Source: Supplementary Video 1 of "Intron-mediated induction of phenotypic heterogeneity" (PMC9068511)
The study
The authors ask how budding yeast (Saccharomyces cerevisiae) regulates ribosomal proteins under stress, and whether the level of one of them, the small-subunit protein Rps22B, in single cells relates to how those cells cope with starvation.

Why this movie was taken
It is the long-starvation experiment; a companion movie uses a shorter starvation. Cells with GFP fused to Rps22B (green; the paper calls its strong local signal nucleolar) grow in a microfluidic chamber at 30 °C. Grey is the transmitted-light image. The media flushed through are rich medium (YPD), YPD with lithium chloride (an osmotic and cationic stress), spent medium (starvation), then YPD again. The label at top left names the medium; the meaning of the seconds in brackets is not stated. The clock at top right is h:min:s, with one image every 5 min, from 0:00:00 to 23:35:00. 100× oil objective, single field, scale bar 10 µm.

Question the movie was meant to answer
Does a cell's Rps22B-GFP level before a long starvation relate to what happens to that cell afterwards, and how do the green signal and the cells' appearance change as the medium changes?

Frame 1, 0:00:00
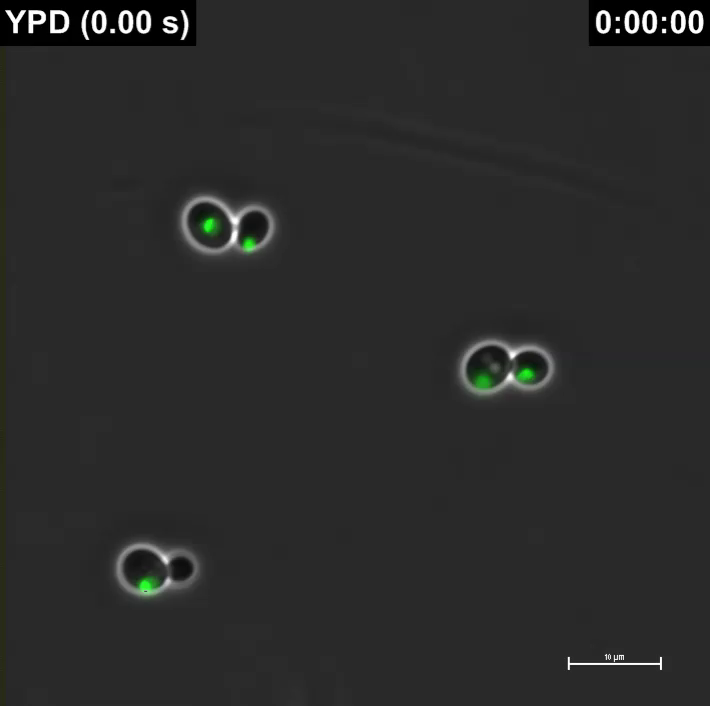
These are budding yeast growing in rich medium, where high TORC1 and PKA activity normally drives heavy investment in ribosomes. Ribosomal proteins are made in the cytoplasm, imported into the nucleus and assembled onto new rRNA in the nucleolus, and the small subunits are then exported. Rps22B is one of two near-identical copies of a small-subunit protein, so its level can vary while its paralogue Rps22A presumably covers the basic need. The experiment will impose lithium, which adds osmotic stress and is known to disturb RNA processing, then long starvation, then refeeding, to ask whether a cell's Rps22B level beforehand relates to its fate.

For now the cells are in the division cycle: all three are budded. Rps22B-GFP is concentrated in one compact patch per nucleated compartment, as expected for a nucleolus, with little visible in the cytoplasm at this display setting. In two pairs mother and large daughter each carry a patch, so the nucleolus has probably already been divided between them. The third has a small bud without signal, consistent with a nucleus still in the mother. The patches differ in brightness, but focus could contribute, so one frame cannot rank the cells' Rps22B levels. The smooth, phase-dark cell bodies look intact and healthy.

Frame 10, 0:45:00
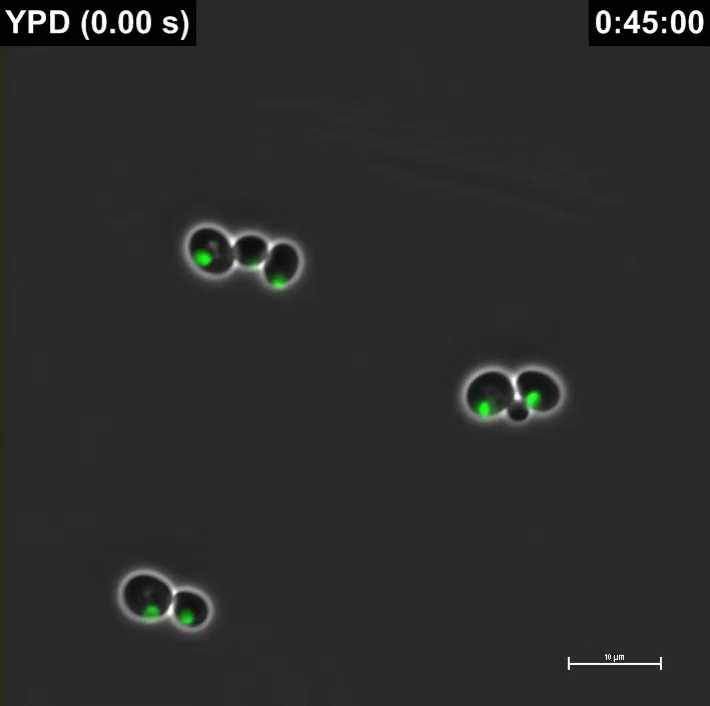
The cells are cycling quickly in rich medium and passing ribosome-making capacity to each daughter. In the lowest pair, the mother's Rps22B-GFP patch stretches toward the neck at 10 min, and by 15 min mother and bud each hold one. This supports the earlier reading that the nucleus was still in the mother, and fits late anaphase: in budding yeast the rDNA is among the last chromatin to separate, needing condensin and Cdc14. That daughter then enlarges without a visible bud of its own, as expected if small newborn cells need a longer G1.

The other two pairs have started new cycles. A bud appears between the upper cells by 10 min, and another at the junction of the right pair by 30 min. Budding beside the previous division site suggests the axial pattern of haploids. The upper bud has grown large and shows faint signal at 45 min, possibly an arriving nucleolus. Patch brightness fluctuates without a clear trend, so this is the unstressed baseline.

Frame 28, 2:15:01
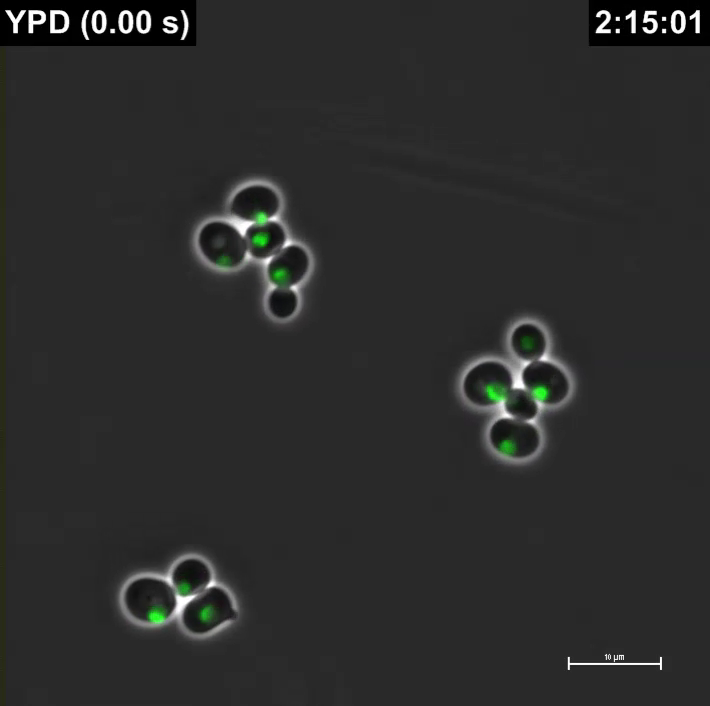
The cells are still in unstressed rapid growth, going from 8 cell bodies to 14 (buds included) in 90 min, and each bud starts without Rps22B-GFP and then receives a nucleolar patch. The upper cluster's central bud has no clear patch at 2:00 but a bright one at 2:15, as the left cell's patch dims, so that cell is probably its mother. In the right cluster, the left mother's patch now stretches toward its newest bud, resembling the late-anaphase segregation seen before.

In the lowest pair the mother rebuds by about 1:15, but the daughter whose nucleolus arrived at 0:15 shows its first bud only at 2:15. This supports the longer daughter G1, during which newborns must make enough ribosomes to reach Start size.

That daughter buds opposite its birth site, a bipolar-like choice that weakens my earlier haploid inference. Patches vary in brightness within single cells, without a sustained trend, so no cell can be ranked yet.

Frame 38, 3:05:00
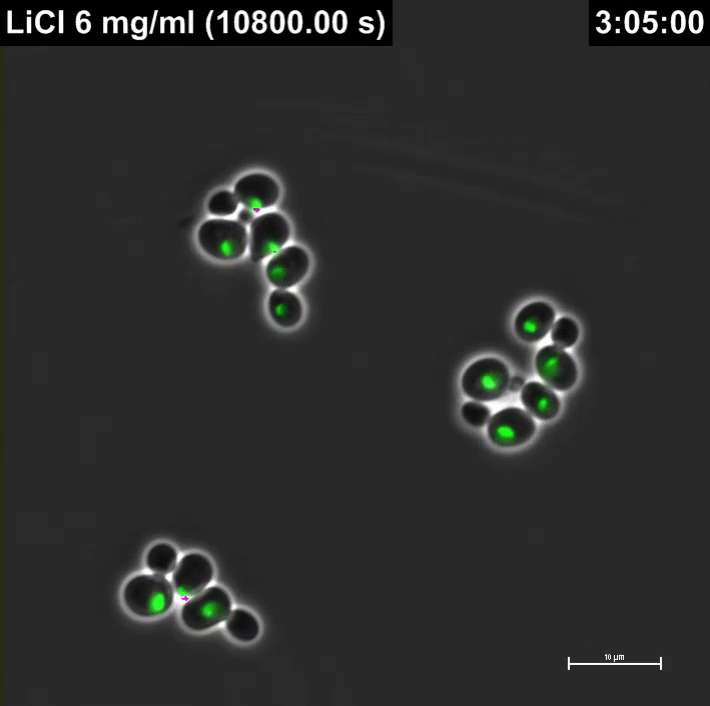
The cells complete another round of rapid growth in rich medium, then meet lithium at 3:00, five minutes before this frame. They go from 14 to 20 bodies, the newest still small and without a Rps22B-GFP patch, so their nuclei have probably not yet divided.

In the upper cluster's lowest pair, the mother's nucleolus reaches the neck at 2:25, and the bud holds a patch at 2:30, repeating the fast transfer seen before. In the right cluster, the central bud holds its own patch from 2:20, just after the left mother's patch stretched toward it; the right-hand cell had already supplied the top bud at about 1:55. The left mother then starts another bud at about 3:00, so mothers rebud within roughly 40 min of anaphase.

At 6 mg/ml, about 140 mM, lithium should draw water out within minutes and activate Hog1. As Li⁺ enters, it is known to inhibit Hal2, letting pAp build up and block RNA exonucleases. The right and lowest clusters' outlines shrink by about 0.7% between 3:00 and 3:05, where they had been gaining 2-4% every 5 min, which suggests a small, immediate water loss; the upper cluster only slows. No Rps22B-GFP shift beyond earlier fluctuations is visible yet.

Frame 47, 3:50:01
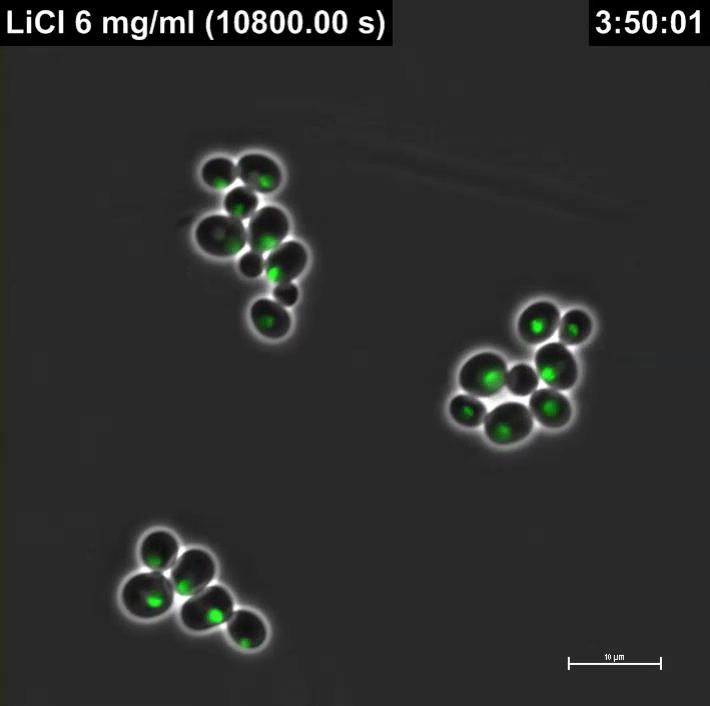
The cells keep growing and dividing under the lithium label, so at this dose the stress has not stopped the cycle. Bodies rise from 20 to 22, and six of the seven buds that lacked Rps22B-GFP at the switch now hold a nucleolar patch. In the lowest cluster, the patch reaches the neck at 3:15-3:20 and the outer bud has its own by 3:25. In the upper cluster, the left mother's nucleolus elongates toward the central bud, which has a patch by 3:45.

Those cells may have been committed to mitosis before lithium acted, but the two upper-cluster buds that become clear at about 3:15 and 3:25 show that budding continues too. Hog1 activation usually delays the cycle only briefly, and glucose-grown yeast, which exports Li⁺ through Ena1, tolerates it fairly well; the brief check on expansion at the switch has already passed.

Some patches look broader or dimmer, but they recover between frames, so a sustained Rps22B response is not yet evident. Pale vacuole-like areas in two upper cells could reflect focus.

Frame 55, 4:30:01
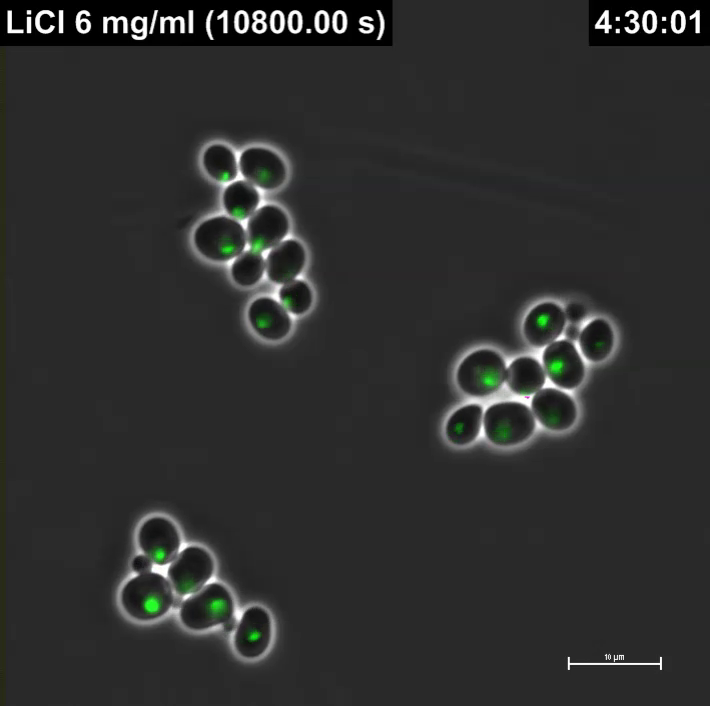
The cells keep passing Start and finishing mitosis 90 minutes after the switch, but more slowly. Bodies rise from 22 to about 26, about 30% more than when lithium began, against 75% in a similar stretch of rich medium. Their combined outline grows about 22% in the last hour, against 36% in the final hour of rich medium, so cell expansion itself has slowed and not only the timing of buds. New buds emerge from about 4:10 in the right cluster and 4:15-4:25 in the lowest, too late to be mere leftovers of pre-lithium commitment.

Nucleolar inheritance still works: the left mother's Rps22B-GFP patch reaches the neck and leaves faint signal in the central bud by 4:15, when the upper cluster's lowest bud also gains a patch from the cell above it. Two right-cluster daughters swing outward by 4:05, probably as septa split.

The right cluster's lower-right cell stays dim from 4:05, but neighbours remain bright, so focus or cell-specific change fits better than a shared lithium response. The pale areas noted earlier have faded, arguing against lasting vacuole swelling.

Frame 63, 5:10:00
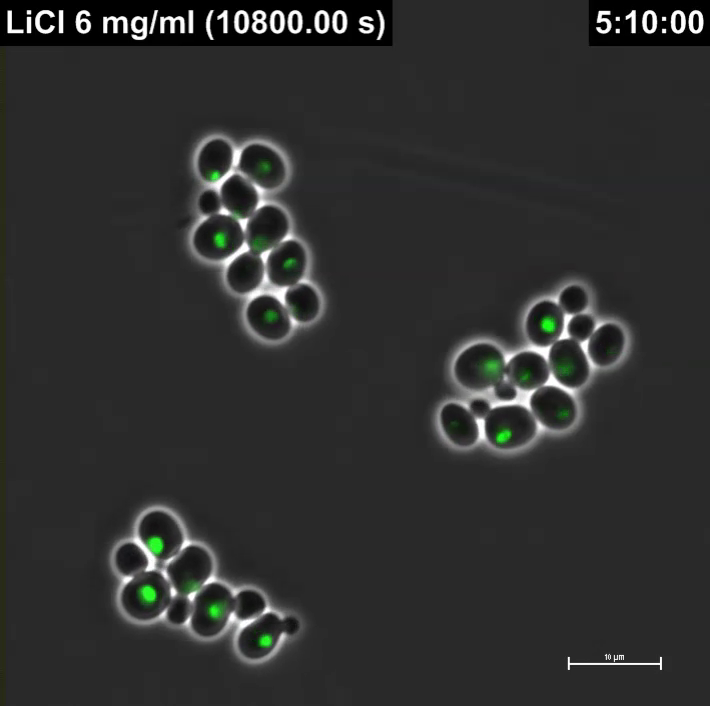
The cells are still passing Start two hours after the switch, and buds keep filling with cytoplasm, so lithium at this dose allows growth. New buds appear in all three clusters between about 4:40 and 4:50, taking bodies from roughly 26 to 31. That pace still suggests slower cycling than in rich medium.

In the lowest cluster, the outer daughter whose nucleolus arrived by 3:25 buds near 4:40-4:45, about 20 min after its mother, so the daughter's G1 delay persists. It again buds away from its birth site. Its 75 min wait is shorter than the earlier daughter's two hours, so lithium has not lengthened every G1.

Two large buds complete nuclear division. The right cluster's central bud shows a clear Rps22B-GFP patch by 4:45-4:50. In the upper cluster, the large bud below the central cell receives a weak patch at 4:40, as its mother's patch spreads to the neck, but this fades within about 20 min.

Rps22B-GFP is now beginning to diverge. Since 4:00 the summed signal has fallen by roughly a fifth in the upper cluster and a quarter in the right one while their cells grew, and has risen by about a quarter in the lowest, where the large mother's patch is bigger and brighter. Bright and dim cells also lie side by side, so focus alone is unlikely. Lithium may be splitting the cells into higher and lower Rps22B states.

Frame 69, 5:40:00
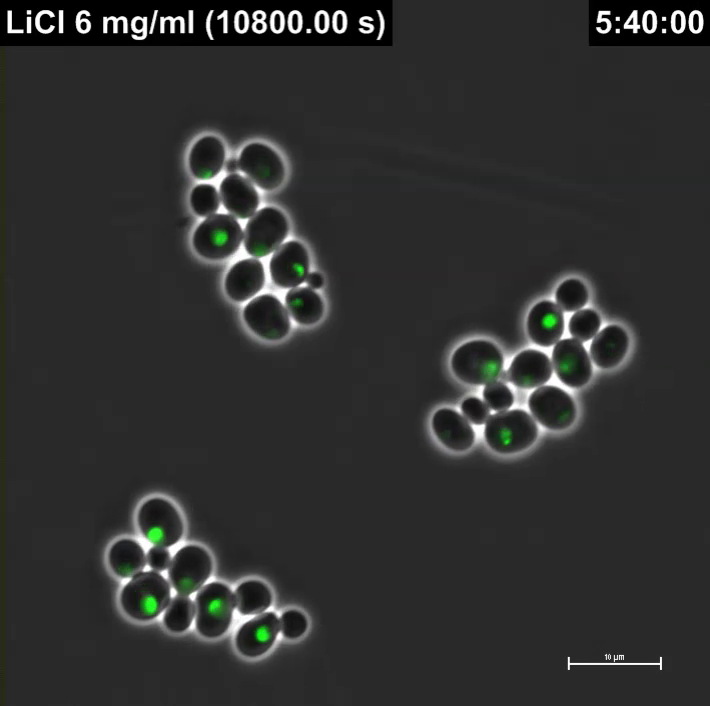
The cells keep growing after more than two and a half hours in lithium, while their Rps22B levels diverge. Since 4:00 the summed nucleolar signal has fallen by about a third in the upper cluster and nearly a half in the right one, although both grew, and has risen by about 40% in the lowest. Within clusters the contrast is sharp: the upper cluster's left mother and the right cluster's upper-left cell stay bright beside cells that are now faint. Such neighbours share nearly the same focus, so much of this is probably a real difference in Rps22B supply. In other work RPS22B represses its own expression more than tenfold through its 5′ UTR (PMC7732827), so feedback could contribute.

One loss is easy to follow. The upper cluster's bottom cell dims at 5:30 and stays dim, though it has no bud to share its signal with.

The cycle continues. The lowest cluster's left bud, already large, receives a nucleolus from the big mother below it at 5:25-5:30. Three buds appear: one beneath the lowest cluster's top cell at about 5:15, and two in the upper cluster, at about 5:25 and by 5:40. The bud on the lowest cluster's outer daughter more than doubles its volume, so polarised secretion and turgor-driven expansion persist.

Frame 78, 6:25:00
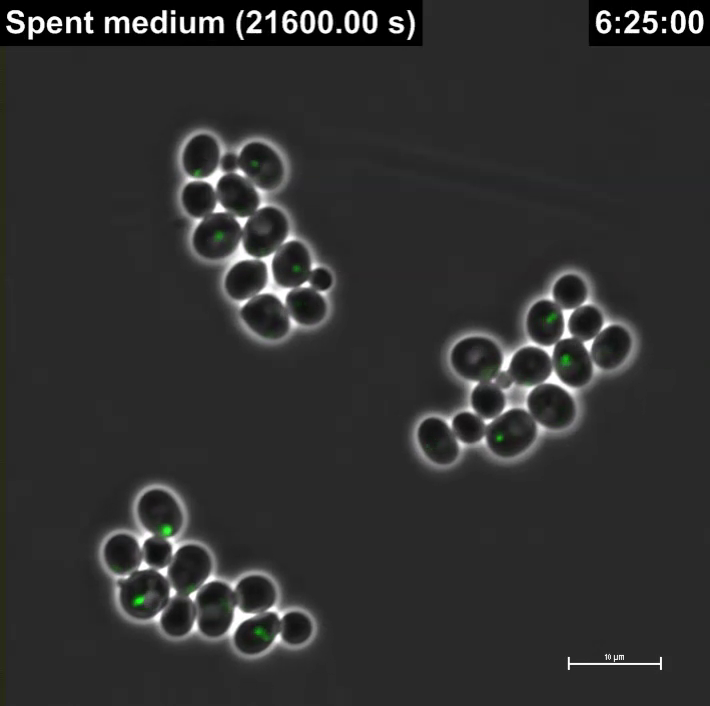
The cells have just been moved from lithium into starvation, and for the first time they respond together. Until 6:00 buds keep swelling, with a new one emerging from the right cluster's left mother, although bright and faint cells already coexist. Between 6:00 and 6:05 all three clusters suddenly expand by about 3% in outline, fitting water entry as external lithium washes out. From 6:10 their outlines stop growing altogether, so growth ends within about 10 min of the switch. No bud clearly gains a nucleolus.

Nucleolar Rps22B-GFP falls with it. The summed signal is down by more than a quarter at 6:05, almost a half at 6:10 and about 70% at 6:25, in every cluster, and the lowest cluster's middle mother almost loses hers.

Nutrient loss is known to lower TORC1 and PKA activity within minutes, shutting down rRNA and ribosomal-protein synthesis, so nucleoli are probably running out of new assembly. Growth dilution cannot explain this fall. Export or degradation could, since yeast destroys unassembled ribosomal proteins in the nucleus (PMC5026473); GFP quenching by cytosolic acidification could add to it.

Pale round areas, probably vacuoles, appear in several large cells by 6:10-6:25. Starvation-driven vacuole fusion or the same water entry could produce them.

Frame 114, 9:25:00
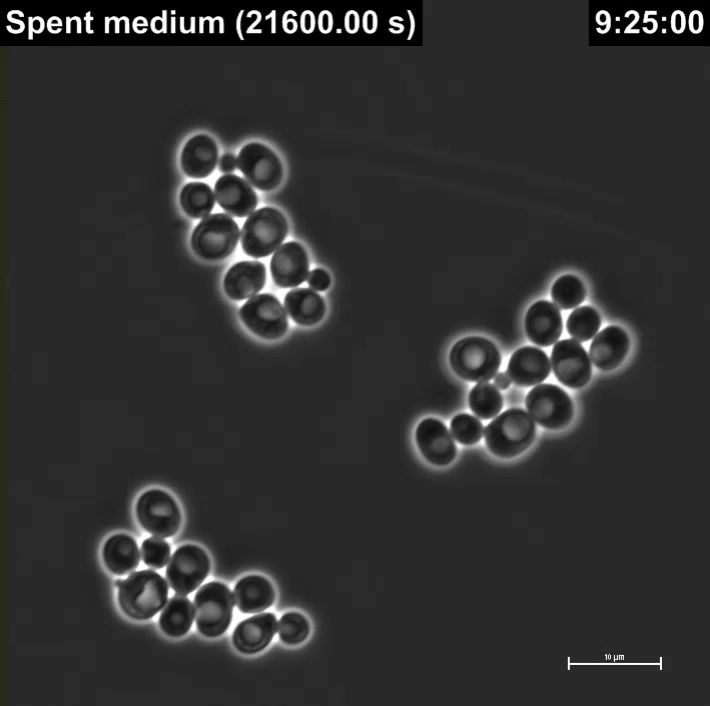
The cells have stopped proliferating and entered starvation arrest while losing their nucleolar Rps22B-GFP signal. All 35 bodies remain, with no new bud, and cluster outlines stay constant within about 1% for three hours, so many cells halted mid-cycle rather than reaching an unbudded G1. Most patches are faint by 6:55, only traces persist at 7:25-7:55, and none is detectable from about 8:20. The brightest patches generally last longest, as a shared decay falling below detection would produce.

Low TORC1 and PKA activity probably stops rRNA and ribosomal-protein supply while existing Rps22B is exported or degraded. Acid quenching, or bleaching no longer offset by synthesis, could contribute; the speed of recovery on refeeding should help separate them.

Meanwhile the pale vacuole-like areas enlarge and sharpen in most larger cells, gradually and lastingly. This favours starvation-driven vacuole fusion and autophagy over simple lithium washout, though autophagy itself is not seen. The cells also start to lose their phase-dark look, slowly and in all three clusters, as vacuoles fill more of each cell and the cytoplasm itself lightens, possibly by losing dense material. Outlines stay intact, so there is no sign of lysis.

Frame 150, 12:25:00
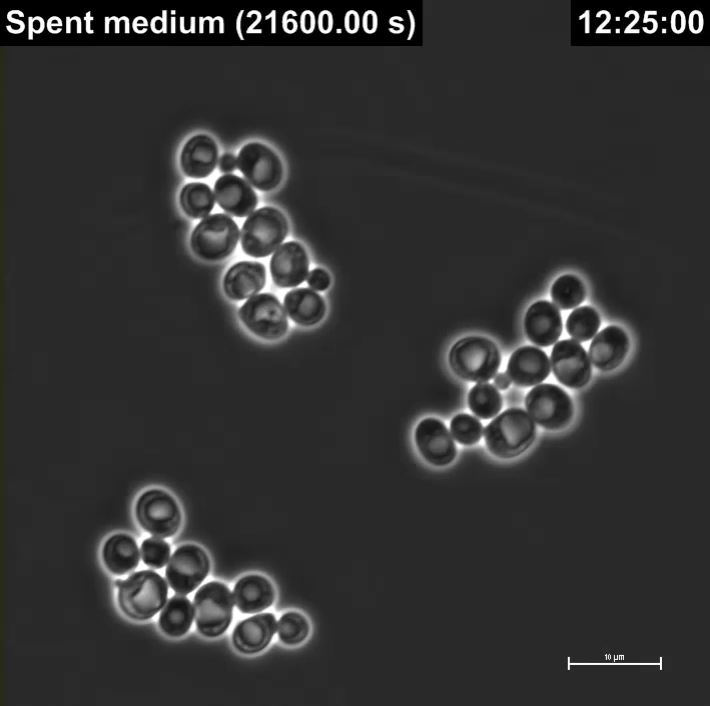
The cells stay in deep starvation arrest and keep reorganising internally. All 35 bodies persist without new buds or visible growth, and the small buds remain frozen mid-cycle six hours after the switch. No nucleolar Rps22B-GFP returns in any cell, so its loss is sustained rather than a transient dip. With no visible signal left, cells can be compared by earlier level only from the frames before starvation.

The slow change is inside the cells. Nearly every cell continues to pale at a steady pace, most in the lowest cluster and least in the right one, which suggests gradual loss of cytoplasmic density as well as vacuole growth. Vacuoles differ between cells. Several become larger or more irregular, and the bottom mother of the upper cluster develops a mottled vacuolar region from about 10:55 that persists. Its granules could be undegraded autophagic material, lipid droplets or polyphosphate; phase contrast cannot tell. The upper daughters in the right cluster remain the darkest, with little visible vacuole. Outlines remain intact and no cell lyses, but viability can only be judged on refeeding.

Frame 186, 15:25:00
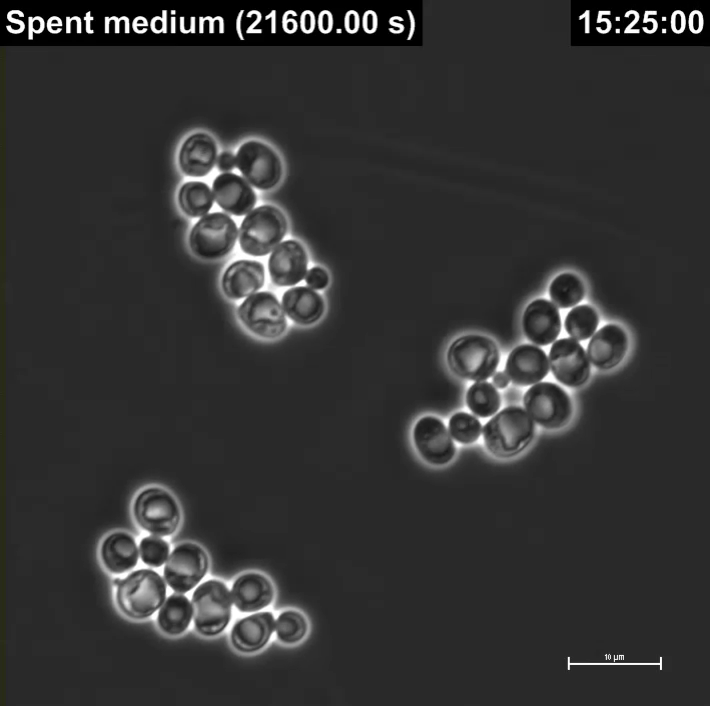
The cells remain in arrest more than nine hours after the switch, but they are not structurally inert. All 35 bodies persist, the small buds stay frozen, and no nucleolar Rps22B-GFP returns, giving no sign that any cell has resumed ribosome assembly or the cycle.

The general paling continues and the clusters draw apart: the lowest is now the palest and its outline has shrunk by about 2% since arrest began, while the right cluster is the darkest and has not shrunk. Slow loss of cell contents could explain both changes.

Vacuole remodelling is slow and uneven. The right cluster's bottom mother now has a lobed, sharply dark-edged vacuole, the upper cluster's top-left cell has lost its smooth round one, and the mottled bottom mother keeps granules in or against hers. Organelles pressing on the vacuole, excess membrane as its volume falls, or lipid droplet uptake could explain this; in other work, stationary-phase vacuoles engulf lipid droplets through raft-like membrane domains (PMC5462540).

The right cluster's upper daughters have changed least, so cells are probably settling into different starved states. Without lysis or visible GFP, neither appearance yet predicts survival.

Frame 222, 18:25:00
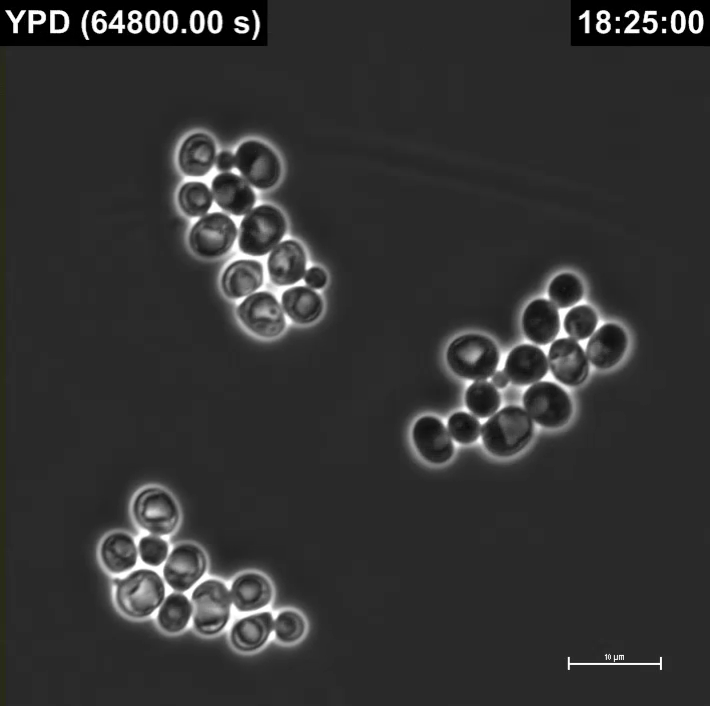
Some of the starved cells are responding to fresh rich medium while their neighbours are not. Until 17:55 all stay in arrest and pale a little further. The medium changes at 18:00, and by 18:15 every cluster shrinks by about 1% in outline and most cells dim slightly, as expected if richer, more concentrated medium reaches them all and draws out a little water.

Only some cells then go further. By 18:25 nearly all right-cluster cells have darkened strongly, most of it between 18:10 and 18:25, and their vacuoles have faded or smoothed, including the lobed one in the bottom mother. The upper cluster is mixed, with at least three large cells dark beside pale ones. The lowest cluster goes no further than the first small step.

Glucose is known to restart glycolysis and PKA signalling within minutes, so the strong darkening probably reflects altered cytoplasmic density and vacuole remodelling as metabolism resumes. The clusters are separate lineages, so inherited state could matter; the shared first step and the adjacent responders and non-responders argue against medium delivery as the cause.

No bud emerges or visibly grows, so cycle re-entry is not shown. Rps22B-GFP also remains invisible in darkened cells, which weakens acid quenching as its main loss, since pH should recover quickly. Pale cells may be slow, dormant or dead.

